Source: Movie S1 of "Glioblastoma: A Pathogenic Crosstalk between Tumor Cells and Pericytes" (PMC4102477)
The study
The authors place human glioblastoma cells on living mouse brain slices, in mouse brains and in culture with mouse brain pericytes (contractile cells around small vessels), and use live imaging to study how tumor cells and existing blood vessels interact.

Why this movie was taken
It is part of the basic description of tumor cells seeded on brain slices, with no inhibitor treatment. The cells are human U373 glioblastoma cells transfected with GFP-actin (green, reports actin). Vessels were labeled beforehand with DiI (red). The GFP-actin cells also carry the dye CMTMR, shown in red too, so red is not only vessel. It is a single panel, a 4D reconstruction of a two-photon recording, with 6 min between frames for about 6 h 18 min, played at 4 frames per second. No clock or scale bar is visible in the frames checked. Colored arrows and arrowheads were added by the authors.

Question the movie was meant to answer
Over several hours, how do the tumor cells and their actin behave near a vessel, and does the shape or position of the cells or the vessel change?

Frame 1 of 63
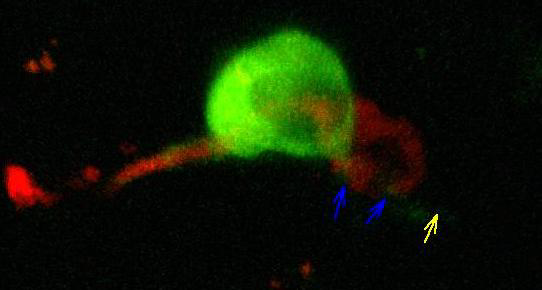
A human U373 glioblastoma cell sits against a small vessel in living mouse brain tissue, and the question is whether its actin machinery only holds onto that vessel or also reshapes it. In normal brain, a capillary is an endothelial tube wrapped in basement membrane and pericytes, some of which can contract and adjust its calibre (PMC5862523). Glioma cells are known from other work to use vessel surfaces as tracks, pushing out protrusions by actin polymerization and pulling with actomyosin.

At the start, the tumor cell body is rounded, without a broad lamellipodium, but the cell already reaches along the vessel on both sides. GFP-actin lines the slender strand for about half a body diameter, and a fainter trace runs under the loop on the opposite side and beyond it, where the authors' arrows point. These are probably thin processes in contact with the vessel. Within the body, GFP-actin is strongest along the flank away from the loop and weaker in the interior, where the nucleus probably excludes some of it, although cell thickness also affects brightness in this reconstruction.

The loop, with its dim center, and the strand are probably DiI-labeled vessel, since the strongest part of the strand carries no GFP. CMTMR shares that channel, so signal overlapping the cell body could be tumor cytoplasm. One frame cannot show whether the cell is exerting force.

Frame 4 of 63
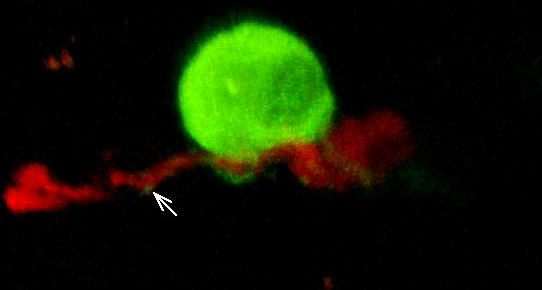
The tumor cell straddles the vessel, with most of its body on one side and actin-containing contacts reaching past it. Within 12 minutes a thin GFP-actin line extends from the body across the loop to its far edge (blue arrow), and it is still there at 18 minutes. The DiI signal now runs as a nearly continuous band beneath the body, linking the strand to the former loop, so the signal overlapping the cell earlier is more likely vessel than tumor cytoplasm. A small GFP-actin bulge lies across this band. Along the strand, the earlier GFP-actin lining shrinks to short pieces and a spot at the bend (white arrow), consistent with a process that is pulling back or is held at one point. The faint trace beyond the loop persists.

The body looks rounder, its GFP-actin more even, and the vessel beneath it more bent, with the loop's hollow centre mostly filled in to a dimmer patch. Contraction through these anchors could do this over 18 minutes, as could the vessel's own unlabeled pericytes. However, surrounding particles shift steadily opposite to the cell, which suggests a turning viewpoint or tilting tissue. This could produce much of the apparent reshaping, so vessel deformation remains unproven.

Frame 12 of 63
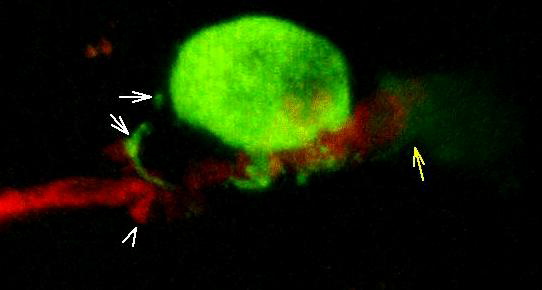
The tumor cell engages a side branch of the vessel through an actin-rich contact and then stretches that link to the limit of detection. Within about 18 minutes, a knobbed, DiI-positive stalk swings up to the cell body, while the thicker strand briefly parts from the stalk's base and then meets it again. GFP-actin gathers where knob and body meet, and a thin GFP-actin line appears along the stalk's length. As the knob moves away, the contact stretches into a tether, leaving a bright curved strand along the stalk's remnant and an isolated spot at the cell margin. Traction followed by release, or by thinning of the tether, is a likely cause. The background particles keep drifting steadily, so a turning view alone poorly explains this approach and retreat, which makes local force more plausible than before. However, the total vessel signal rises and then falls in the same period, so parts of the branch may also be moving into and out of the imaged volume, and the stalk could still be a CMTMR-filled tumor process.

Elsewhere the cell keeps its hold: the GFP-actin foot across the vessel persists, small actin clusters appear along the vessel's underside, and a broad, dim GFP-actin area spreads beyond the former loop, perhaps a thin lamella. The body flattens and its projected area grows by about a quarter before easing back slightly, through spreading or tilt.

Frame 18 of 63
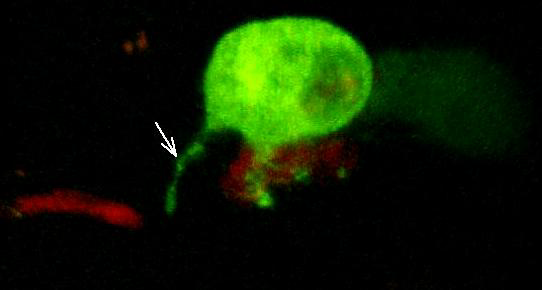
The tumor cell keeps, or rebuilds, an actin-containing process on the side facing the vessel strand. Its body margin is drawn into a corner toward the curved strand, and over the next 12 minutes or so the strand, isolated spot and body join into one beaded process (white arrow), which then straightens. Such a quick rejoining suggests that a thin connection persisted below detection. The concave margin between this process and the foot across the vessel suggests cortical tension between two anchors.

Meanwhile the DiI signal loses continuity. The knobbed branch and intervening band fade first, leaving a blunt-ended strand separated from a compact segment beneath the cell, where actin-rich contacts persist. Traction could gather or detach vessel here, but tilt or movement out of the imaged volume could also open this gap, so rupture is unproven.

The dim GFP-actin area closes the gap that separated it from the body and now has a smooth outline about half the body's projected area. It is as plausibly a second, deeper tumor cell as a lamella.

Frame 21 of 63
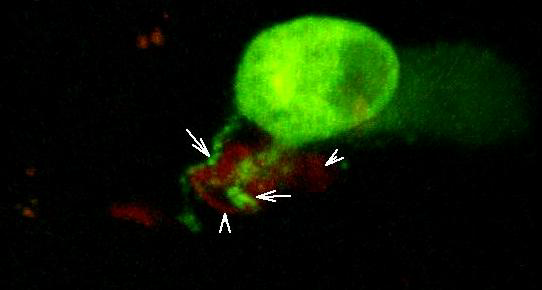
The tumor cell now holds the compact vessel segment with two actin-rich processes. GFP-actin in the foot across the vessel changes from scattered clusters to a curved band (horizontal white arrow), then a short thick bar at its underside, while diffuse GFP-actin still links it to the body. Local actin assembly or contraction could produce this.

Over the same 18 minutes, the DiI-labeled segment spreads toward the beaded process and reaches it, closing the gap between process and foot. The process bends around the segment's edge while the body moves the other way, about twice as far as the background particles drift. Pulling by the tumor cell could therefore be reshaping the vessel, and contraction of unlabeled pericytes is another possible source of force, although tilt could also expose more of the segment. The body's drawn-out corner rounds off, so tension there may have eased.

The process tip briefly meets the blunt strand, but the strand then shortens and dims, mostly from its far end. That pattern favors movement out of the imaged volume over pulling, and rupture remains unproven.

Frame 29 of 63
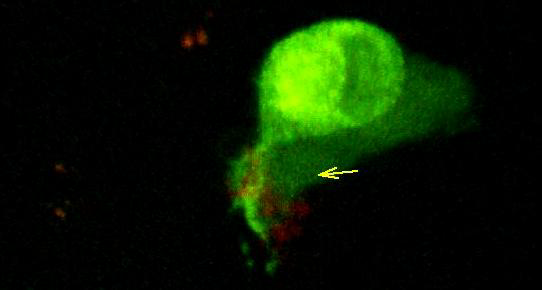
The tumor cell reorganizes its grip, shifting from two separate processes to one thick actin-rich stalk backed by a broad sheet. For about 30 minutes the foot narrows into a stalk ending in a bright GFP-actin patch, the beaded process lengthens into an arc, and the DiI-labeled segment curls into a ring-like bend around the patch. The arc then breaks open and collapses against the stalk within about 12 minutes, leaving beads at its tip, as the body tapers into the stalk. This suggests release of one anchor and actomyosin contraction along the other.

Before this, a thin GFP-actin strip beneath the body (yellow arrow) widens into a sheet that reaches the stalk. As the arc collapses, the dim area's far end draws in by about two-fifths of a body length, so retraction at one end coincides with reorganization at the other. Background particles keep only their slow, steady drift during this fast phase, so rotation alone is unlikely. The sheet's taut edge favors a lamella, though a second, spreading cell remains possible.

The DiI signal ends up dimmer and patchy beside and beneath the stalk. Vessel compression is plausible, but overlying actin or lost depth could contribute. The blunt strand has vanished.

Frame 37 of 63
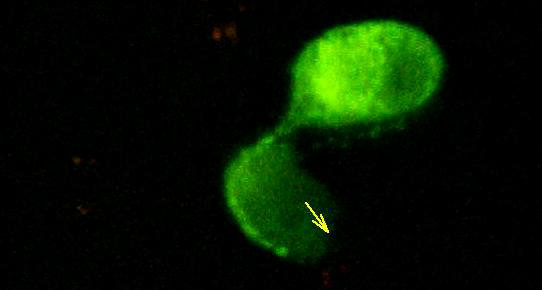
The tumor cell's actin-rich stalk becomes the outer edge of a moving, bag-like lobe. The dim sheet goes on withdrawing its far end from beside the body within about 12 to 18 minutes, leaving faint GFP-actin traces that resemble retraction fibers. Meanwhile its other end curls around a patch of the remaining DiI signal (magenta arrow), then advances past it and fills out. The sheet moves against the background drift, so this is probably real cytoplasmic flow, with rear contraction feeding forward protrusion.

GFP-actin lines the lobe's convex margin as a cortical band, while its link to the elongating body thins late to a narrow neck. This self-contained shape weakens the case for a lamella: a second cell in contact is now about equally plausible.

The DiI signal flanks the stalk in patches on both sides (red arrows), then fades in place under and beside the lobe and is gone by about 42 minutes. Vessel displacement or compression is possible, but masking or lost depth could also explain it, so closure or rupture is not shown. A small separate streak comes into view beyond the lobe's tip while those patches are still present, so it is not their remnant.

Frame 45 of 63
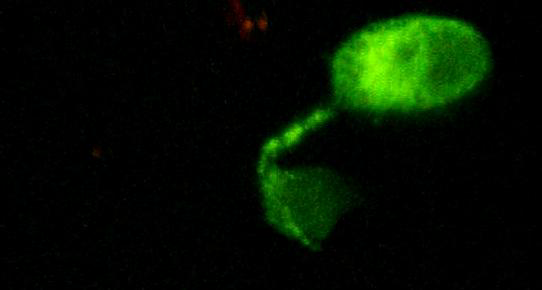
The tumor cell consolidates its broad lobe into a beaded, actin-rich tether ending in a smaller fan. The faint GFP-actin fibers beneath the body gather into a strand beside the neck within 6 minutes, then give way to a bright bead there by 18 minutes (later marked by the blue arrow). This actin joins the neck and spreads along it as the tether lengthens more slowly. Contraction and bundling of retraction fibers, probably by myosin, would explain this better than new protrusion.

Body and fan tip barely separate beyond the shared drift, so the tether grows mainly by narrowing the lobe's near end, not by stretching. The lobe's rounded margin becomes straighter and angular, consistent with tension toward an anchor. The continuous actin edge and recruitment of fibers again favor one cell with a lamella, although a second cell remains possible.

The DiI spot beyond the tip disappears, while a streak appears intermittently elsewhere, consistent with changing depth. No vessel deformation can be read here.

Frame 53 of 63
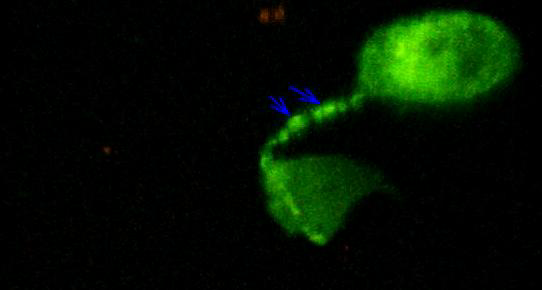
The tumor cell now stretches its actin tether while the fan beyond it spreads again. Over 48 minutes the body moves away from the bend and fan tip by more than the drift of the background spots, while the bend hardly moves. The tether lengthens by about 15%, largely by stretching, unlike before, although depth-dependent drift could add to this. Its actin thins and splits from a few thick beads into a longer string. A dim stretch forms near the body by 18 minutes but keeps a GFP-actin signal well above background. Smaller beads later fill it, as the body margin draws into a short cone, so the tether remains continuous.

The two marked beads (blue arrows) separate and move toward the body, the nearer one somewhat faster than the body itself. This fits stretching plus modest flow or myosin pulling toward the body, though merging beads blur identity. Tension-driven pearling of the tube is another explanation.

The fan grows by nearly a fifth and extends a thin, pointed edge beneath the body, bounded by a concave margin, suggesting protrusion between adhesions. A second cell remains possible. The DiI streak disappears, so vessel response cannot be judged.

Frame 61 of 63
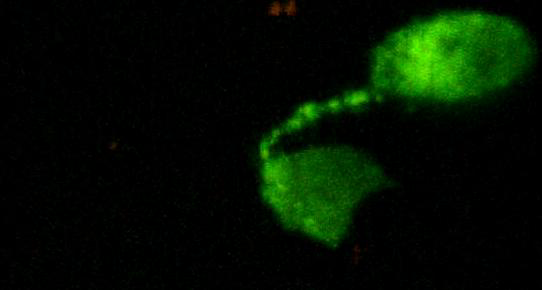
The tumor cell moves actin along its tether toward the body while taking apart the main actin bundle in its fan. Within about 18 to 24 minutes, beads gather into two clusters separated by a faint link. The cluster nearer the body moves faster than the body and reaches its margin, which strengthens the case for actin flow over passive stretching alone. The link between clusters dims strongly at 24 minutes but stays above background, and by 30 minutes smaller beads partly refill it, so the tether was thinned rather than broken. Membrane pearling could shape these beads too. The tether ends only slightly longer. In the last 6 minutes the cluster slips back a little, leaving a short, dim stretch at the body.

In the fan, the oblique GFP-actin bundle and bright tip fade and fragment by 18 to 24 minutes, leaving a more even signal. Bundle disassembly, perhaps with lower contractility, would explain this, although a change of depth could contribute. The pointed edge blunts, then returns, suggesting renewed protrusion.

A faint DiI/CMTMR streak beyond the fan tip reappears but moves with the background, so it shows no vessel pulling.

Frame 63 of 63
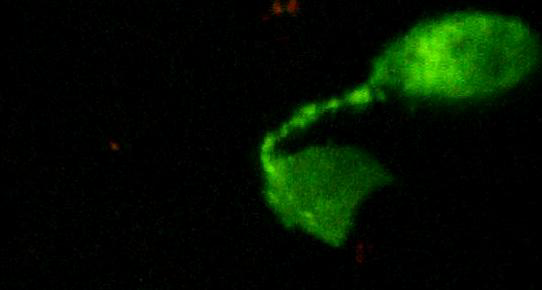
The tumor cell strengthens the link between its body and the tether in the final frame, after it has weakened briefly. In the first 6 minutes the GFP-actin between the bright cluster and the body margin dims further, without reaching background. In the next 6, the rounded body margin draws into a cone that meets the cluster, and the link becomes brighter than at the start. Cluster and body both move only slightly more than the background drift, and by similar amounts. The cone therefore cannot be assigned to pulling from either side; cortical tension or cytoplasm and actin flowing into the neck would both fit. A cone seen in a single frame may also be transient.

GFP-actin also becomes more continuous around the bend into the fan. The tether's unbroken signal fits one mechanically linked cell, though a second cell is not excluded. The fan keeps its pointed edge and concave margin, so its adhesions probably hold.

The faint DiI/CMTMR streak again follows the drift. The movie therefore ends with strong evidence for actin remodeling and some for traction, but vessel bending is suggested only in the earlier hours, and its final fate is unseen.

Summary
A glioblastoma cell on a vessel appears to grip it with actin-rich processes, perhaps pull through them, and then rebuild its contacts. At the start its rounded body sits against a DiI-labeled loop and strand, with thin GFP-actin processes already reaching along both. By 18 min an actin line crosses the loop, the vessel signal beneath the body looks bent and the loop's center is mostly filled in. From about 0.5 to 2 h, actin-containing processes hold either side of a compact vessel segment, which loses its visible connection to the strand. Between 2 and 2.8 h one process collapses onto a thick stalk while the vessel signal curls around it, then becomes patchy. Actomyosin contraction could drive this.

From 2.8 to 3.6 h a dim GFP-actin sheet draws in its far end and fills a lobe beyond the stalk. From 3.6 to 5.2 h the lobe's near end narrows into a beaded tether, which then stretches as the body moves away. By 6.2 h actin has gathered toward the body, whose margin meets the tether as a cone in the last frame, while the fan keeps its pointed edge.

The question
The movie answers the question partly. It clearly shows the tumor cell changing from a rounded body with thin processes along the vessel (frame 1) to a body with thicker vessel-side processes (frame 18), a stalk with a sheet (frame 29), and a body tethered to a fan (frames 53 and 63), with actin concentrated in contacts and tether. The vessel signal bends and shifts in the first 3 h (frames 1–29), and local motion unlike the background drift supports force acting there. Vessel-only signal more than doubles in the first 24 min, falls by about four fifths by 1.7 h and is nearly gone by 2.8 h, so much of the change may be vessel entering or leaving the imaged volume. No DiI remains beside the lobe by frame 36, so the vessel's fate is unknown. One recording without an inhibitor cannot establish the force mechanism, nor separate tumor pulling from contraction of unlabeled pericytes. In other reports, beaded glioma processes called flectopodia contact pericytes, and blocking Cdc42 in tumor cells reduces them and vessel bending (PMC10177553).

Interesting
1. Actin beads gather along the tether and move toward the body, one cluster faster than the body itself (frames 53–60). This could be myosin-driven flow or membrane pearling under tension. Movement is fairly certain, mechanism is not. Image a membrane marker and labeled myosin together, with blebbistatin or laser cutting of the tether.

2. The sheet empties beside the body and fills the fan against the drift (frames 29–37). One cell could be transferring cytoplasm forward while its nucleus, probably the dim area in the body, stays behind; alternatively, the fan is a second cell. An unbroken GFP-actin link along the tether favors one cell modestly. CMTMR does not help, because in body, tether and fan the shared-channel signal simply follows GFP brightness. A nuclear label and photoactivated GFP in the body would test continuity.

3. The vessel segment loses its connection to the strand, then its signal fades (frames 12–36). This could be displacement, compression, damage, or simply loss from the volume; confidence in a biological cause is low. Use a separate-color endothelial or pericyte reporter, deeper stacks, and post-imaging laminin staining.

